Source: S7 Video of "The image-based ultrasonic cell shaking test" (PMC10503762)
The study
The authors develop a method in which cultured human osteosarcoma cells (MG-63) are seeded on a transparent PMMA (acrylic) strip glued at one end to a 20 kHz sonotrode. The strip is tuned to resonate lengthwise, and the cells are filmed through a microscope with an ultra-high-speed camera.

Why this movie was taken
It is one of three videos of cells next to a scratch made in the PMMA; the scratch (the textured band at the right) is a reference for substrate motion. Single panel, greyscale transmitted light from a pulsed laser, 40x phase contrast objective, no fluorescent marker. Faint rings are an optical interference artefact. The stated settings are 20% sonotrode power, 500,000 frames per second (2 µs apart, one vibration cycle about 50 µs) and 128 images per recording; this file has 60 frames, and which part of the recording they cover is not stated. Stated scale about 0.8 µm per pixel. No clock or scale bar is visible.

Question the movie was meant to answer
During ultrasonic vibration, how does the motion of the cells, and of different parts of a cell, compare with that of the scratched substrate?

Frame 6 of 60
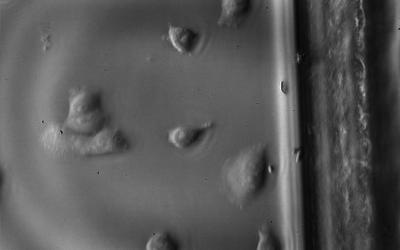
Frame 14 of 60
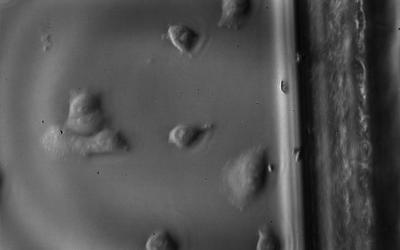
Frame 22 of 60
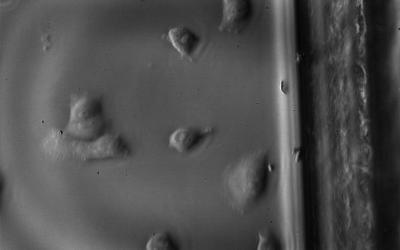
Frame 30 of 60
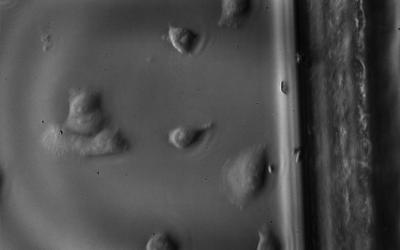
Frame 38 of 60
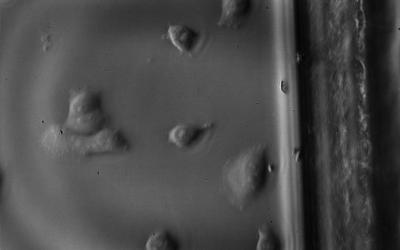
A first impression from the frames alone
The compact cell shows its opposite margins alternately, as if a thin base slides to and fro under a lagging dome. Seen: the lower margin draws out to a point when the plastic is displaced one way (around frames 14 to 21 and 41 to 44). It is blunter, with a small spike clearer on the opposite margin, when the plastic is displaced the other way (around frames 27 to 36). Meanwhile the interior moves less than half as far as the plastic and turns 8 to 10 µs late. Inference: the pointed shape may be not local stretching but the adhered skirt emerging from beneath a taller body that stays nearly still. Of the cells followed, this one moves least with the plastic, so its nucleus may be close to mechanically isolated at 20 kHz.

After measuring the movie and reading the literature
Cell body lags above its shaking attached ends
When the plastic under a compact cell is shaken 20,000 times a second, two opposite points on the cell's rim move with the plastic while the body between them moves less than half as far and about 9 millionths of a second late, so the rim shows on one side and then the other.

What cannot be tested comes first: the movie has no label for adhesions, membrane or nucleus and no height, so 'base', 'dome' and 'nucleus' remain inferences.

What is seen is clear. The plastic swings about 2.6 um each way at 20 kHz. The compact cell's interior follows at 0.46 of that, 64-65 degrees (9 us) late, the same in three of three time windows. A bead at the lower end and a spike at the upper-left end read 0.80 and 0.76, only 9 and 7 degrees late. Template fits read lower. A composite simulation shows why: ends moving fully with the plastic beside a lagging body are under-read by both methods, and ends moving with the body would read 0.43-0.46 at 63-64 degrees, which the data exclude.

The distance between the two ends changes only 0.16-0.18 px, while each body-to-end distance changes about 2 px in opposite directions. So the pointed margin is not one side being stretched on its own; two attached ends pass to and fro past a lagging body. But only two points do this. The left, top and right edges lag too, which weakens the picture of a continuous skirt.

Body lag is present in 6 of 17 measured cells or cell regions: two in this movie, two in S4, one each in S1 and S6, none of four in S8. The constant end-to-end length is clean in two of five cells tested, this one and the S4 star cell (0.12 against 3.2-3.3 px). It is weaker in S1 and S6, and in the second S7 cell the edges themselves lag. A rounded cell in S1 moves fully with the plastic, so compact outline alone does not predict the effect.

A nearly isolated nucleus is not supported: nearly half the motion is transmitted, and the body edges behave like the interior spot.

The source paper already reports the core, a lagging body over a following attachment point, for S1, and says S7 agrees. Left over are the alternating sides, the constant length and the numbers for S7, S4 and S6. The authors blame organelle mass and missing neighbours. A faint bead off the left margin, at 0.15-0.16 and about 140 degrees, hints that height in the fluid matters too, but it is one weak feature. A confocal height map with labelled adhesions and nucleus, taken before filming, would decide.

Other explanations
1. One margin stretching at a time: needs a changing spike-to-bead length; it changes 0.16-0.18 px against about 2 px per side. Plastic strain at 20% power is about 0.0007 (Fig 16), only 0.02 px over 32 px. About 0.05. Shear of the cell on each side, which lengthens and shortens the body-to-end distances in turn, is part of the favoured reading, not a rival.
2. Slip of the base: ends should move as little as the interior; simulated ends of that kind read 0.43-0.46, 63-64 deg, unlike the data. About 0.05; partial slip elsewhere on the rim is not excluded.
3. Focus or relief shading: focus proxy 1-2%; in the same field a large cell (1.10, 8 deg) and a top cell (1.05, 7 deg) follow the scratch. Ratios above 1 show errors of about 10%. The authors name bending as a possible error. About 0.05.
4. Cause of the lag: the authors' organelle mass and missing neighbours, or height in an oscillating viscous layer (about 4 um in water at 20 kHz, textbook formula). Untested here. The left bead leans to the second, weakly; the S1 rounded cell (1.00, 17 deg) shows that a compact outline alone does not predict lag.

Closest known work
Nearest: PMC10503762 (source paper, opened): a body lagging over an attachment point that follows the plastic, shown for S1 and stated for S7. Left as new: opposite ends keeping a constant separation, so that the rim appears on alternate sides, and numbers for S7, S4 and S6.
PMC3948700 (passages read): finite-element nuclear displacement in an adherent cell at 30-100 Hz; modelled, far lower frequency.
PMC6481704 (passages read): height oscillation and loss tangent of adherent cells near 32 kHz on vertical resonators; not resolved into body and ends.
PMC10565720 (passages read): high-speed MG-63 strain under microbubbles; different drive; no body lag in the passages read.
PMC8157064 (passages read): shear waves over oscillating crystals, MHz, review.
Nine searches found no follow-up; titles and abstracts of openly licensed papers only.

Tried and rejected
Whole-cell phase correlation mixes body and ends. Template fits on the ends are biased towards the body, as the composite simulation shows. The rigid-shift control was incomplete because it had no lagging body; the composite simulation replaces it for the ends. The interior ridge tracker failed the rigid control. The edge under the dark body is noisy (R2 0.70). Fixed dark specks are not substrate markers (S1 speck 0.02). In S2 eight windows gave no usable substrate reference. My earlier suggestion that isolated, compact shape governs the lag is withdrawn: the S1 rounded cell goes against it. A check returned nothing and was rerun as a check. Not possible here: adhesion, membrane or nuclear labels, or cell height.

